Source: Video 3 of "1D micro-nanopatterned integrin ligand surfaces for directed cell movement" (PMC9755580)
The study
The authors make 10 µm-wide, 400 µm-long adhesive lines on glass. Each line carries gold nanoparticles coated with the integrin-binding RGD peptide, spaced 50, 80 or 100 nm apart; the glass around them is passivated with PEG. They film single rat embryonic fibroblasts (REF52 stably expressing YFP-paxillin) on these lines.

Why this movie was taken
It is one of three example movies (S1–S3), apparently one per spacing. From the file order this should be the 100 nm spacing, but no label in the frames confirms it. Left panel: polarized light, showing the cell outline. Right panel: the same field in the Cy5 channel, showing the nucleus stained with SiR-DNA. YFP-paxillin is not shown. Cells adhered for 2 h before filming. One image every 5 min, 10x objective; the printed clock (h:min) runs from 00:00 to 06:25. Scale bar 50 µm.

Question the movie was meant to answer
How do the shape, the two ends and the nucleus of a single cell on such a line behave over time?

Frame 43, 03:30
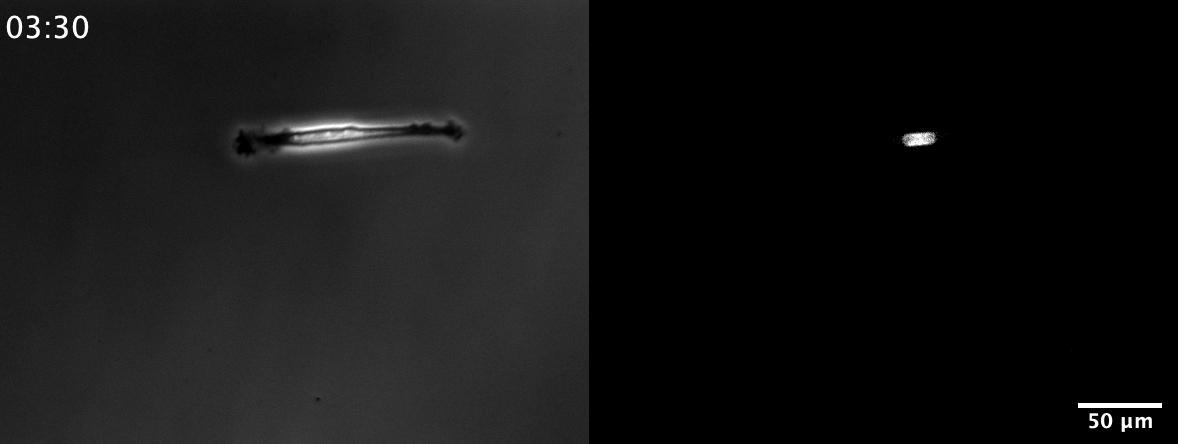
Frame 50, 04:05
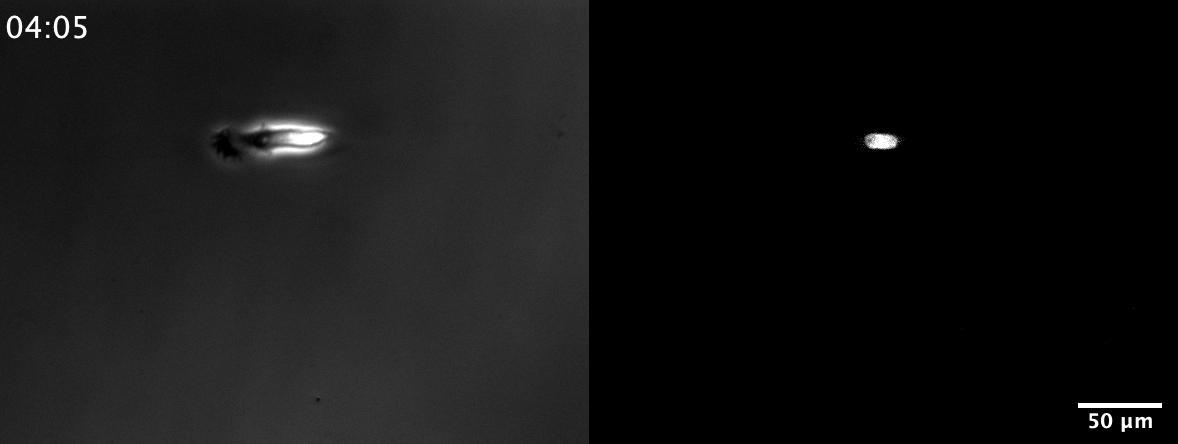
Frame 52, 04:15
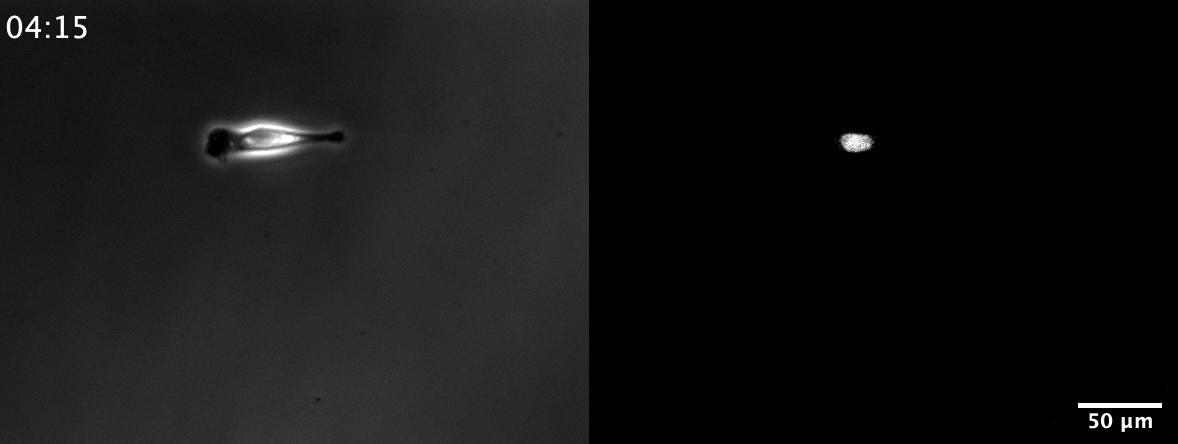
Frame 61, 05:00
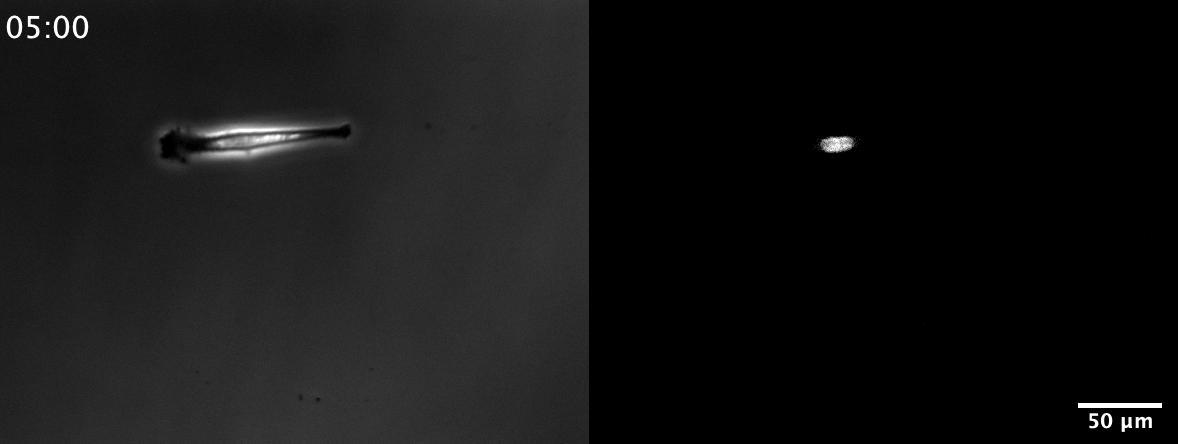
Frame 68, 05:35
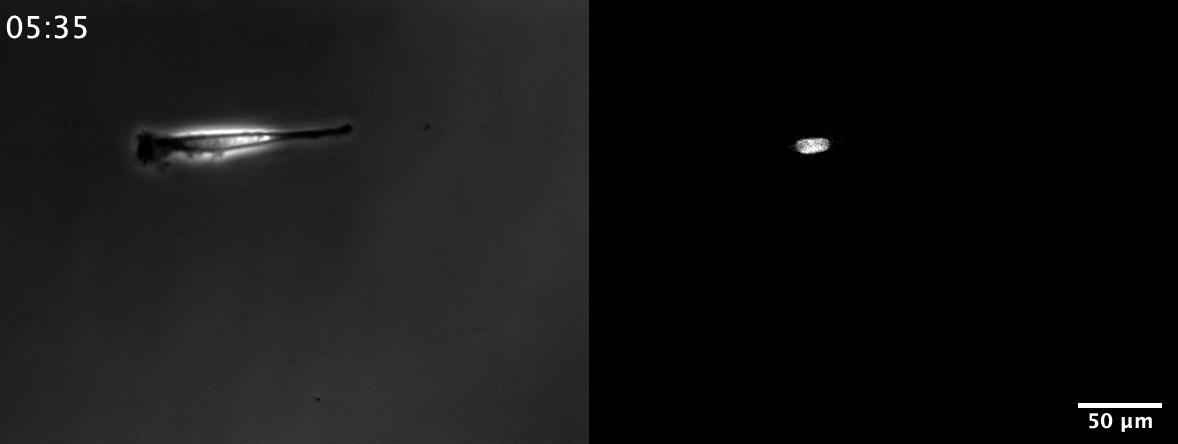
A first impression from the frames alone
The rear re-anchors where a side attachment of the body used to be. From about 03:30 to 03:50 the body outline carries a corner on one side that keeps its place on the glass while the nucleus moves on. This corner smooths out before the 04:05 recoil, which carries the dense rear edge well past the spot. By 04:10 a knob stands a few micrometres short of the spot. It then grows backward and toward the same side of the line, and by about 04:35 it stops within roughly 2-3 µm of the old corner by eye. It stays there until 06:25, apart from one slip from which it returns. The notes treat the shoulder and the later anchor as unrelated. If the coincidence is real, the cell may reuse a prepared foothold, such as residual integrin-rich membrane, deposited matrix or a denser patch of ligand. The second anchor (03:25-04:00) also seems to lie near where the rear of the body narrowed at about 02:20-02:40, but that match is looser. Chance is possible because the body carried several corners.

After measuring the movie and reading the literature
Cell's tail re-anchors near a former side foothold
In one fibroblast crawling along an adhesive line, one of the two new tail anchors formed after a recoil lay within about 1 µm (along the line) of a place where the side of the body had been pinned, but the body had about eleven such places, so one match could easily be luck.

A fibroblast moving left on a 10 µm line stretches, loses its tail grip, recoils and grips again. The first reader noticed that the third grip lies where the side of the body had been pinned. What would decide the cause, namely many recoils in many cells, or paxillin and matrix staining at the spot, is not available here. The count is 1 of 2 re-anchorings in one cell, and the second case counts against a rule.

The coincidence itself is there. I registered the movie to the fixed speck, steady to under 1 px from frame 27, and made kymographs of both cell edges. A notch on the upper edge stays at x = 348-354 in 18 of 21 frames from 02:15 to 03:55 while the nucleus passes it. It is sharp only in frames 45-48, at 351-352, and is gone in frame 49. The recoil carries the rear to about 332-340. The knob is at 341 at 04:10, grows back to 351 by 04:35 and holds at 347-352; it slips to 336 at 06:00 and returns to 350. At settling the outer tip lies within 1.2 µm of the old corner.

Whether this means anything is another matter. The cell carries about eleven persistent corners. A stop placed at random between the landing point and the previous anchor would match some corner this closely in 9% of cases, an upper one in 4%, and would fall within 2.4 µm in 18-32%. The tail also regrew a similar short distance after the first recoil (5.4 µm against 6.5 µm), so the landing point predicts much of the result. The second anchor lies 3-9 µm from the nearest corners. The shared side is not independent, since all three anchors end near the upper edge.

A re-used foothold remains possible. Dark dots become visible near earlier anchors after release, like membrane or migrasome remains (inference; PMC5674152). No dot is seen at 352 when it is uncovered, a weak null. In Video1 a recoiled rear regrows over a dotted track to about its former end, though the end of the line could set that stop. Videos 2, 4 and 5 give no usable test.

The source paper describes stick-slip and attachment cycles at the rear, not this match. Re-use of footprints is known on 1D lines (PMC8257581) and after mitosis (PMC7614879). I judge chance plus ordinary re-spreading about 65% likely; a local foothold, line property or tether shares the rest. The position is seen; the cause is untested.

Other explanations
1. The rear re-grips residue (membrane, integrin or deposited matrix) left by the side foothold: about 20%. FOR: position; small dark dots become visible near both earlier tail anchors after release (x 466, y 124; x 550-563, y 115-134) and at x 428 and 442 along the second stretch, so this cell appears to leave material; in Video1 the rear regrows over a dotted track. AGAINST: no dot is seen at 352 when it is briefly uncovered in frames 50-52, though the halo covers part of it and some other dots need about 10-15 min to appear, so this null is weak; the tail did not stop at the long-lived corners at 453-457 after the first recoil.

2. A local line property (denser ligand or an edge irregularity) holds both corner and tail: about 10%. FOR: notches persist while the cell passes; one upper/lower pair (453 and 456) coincides, and by hand a second pair (388 and 378-390) is close. AGAINST: the corner at 350 has no partner (nearest lower 324); nothing visible at 352 before the cell arrives (frames 6-13, with less certain registration and gold density invisible).

3. A retraction-fibre tether stayed attached at 352 through the recoil and the knob refilled it: about 5%. FOR: steady growth to the old point in 25 min, return after a slip. AGAINST: no fibre resolved at 10x.

4. Drift, halo or splice artefact: under 2%. Registration under 1 px; no repeated frame in the frame-difference trace.

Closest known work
Nearest: PMC8257581 (passages opened): MDCK cells on 1D fibronectin lines leave long-lived fibronectin/laminin footprints that facilitate adhesion and bias later polarity. Same: 1D lines, re-use of visited ground. Differs: whole-path footprint and polarity reversal. What would be left as new is only the match between one side foothold and one later tail anchor, which is not shown to exceed chance.

PMC7614879 (passages opened): retraction fibres are a memory of cell shape, and daughters respread along them to re-occupy the mother's footprint. Same: re-spreading to former adhesion sites. Differs: mitosis.

PMC5674152 (passages opened): integrin puncta on retraction fibres grow into migrasomes that stay on the matrix about 200 min without focal adhesion proteins. Relevant to the dots. Differs: no re-use by the cell.

PMC10165398 (abstract opening only): rounding of interphase cells with retraction fibres. PMC7463699 (abstract opening only): rear stabilisation by FAK in fibroblasts. Hennig et al., stick-slip on 1D lines: cited by the source paper, not found by my search, not opened.

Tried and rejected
Went against the reading: the second anchor does not match; matches at the stated tolerance are common by chance; the shared side is not independent; no dot at the corner site (weak null); no repeat in the other movies.

Failed measurements: the tip finder first picked up debris dots in frames 50-78 and was repeated with the region right of x 375 masked; frame 50 still failed and is by eye. The corner's y position jumped between outer and inner cell edge, so its side rests on the upper and lower kymographs. Video5 was inspected for paxillin at a re-anchoring site but is re-centred between frames.

Not accepted: that Video1 proves memory; its rear stop could also be the end of the 400 µm line.

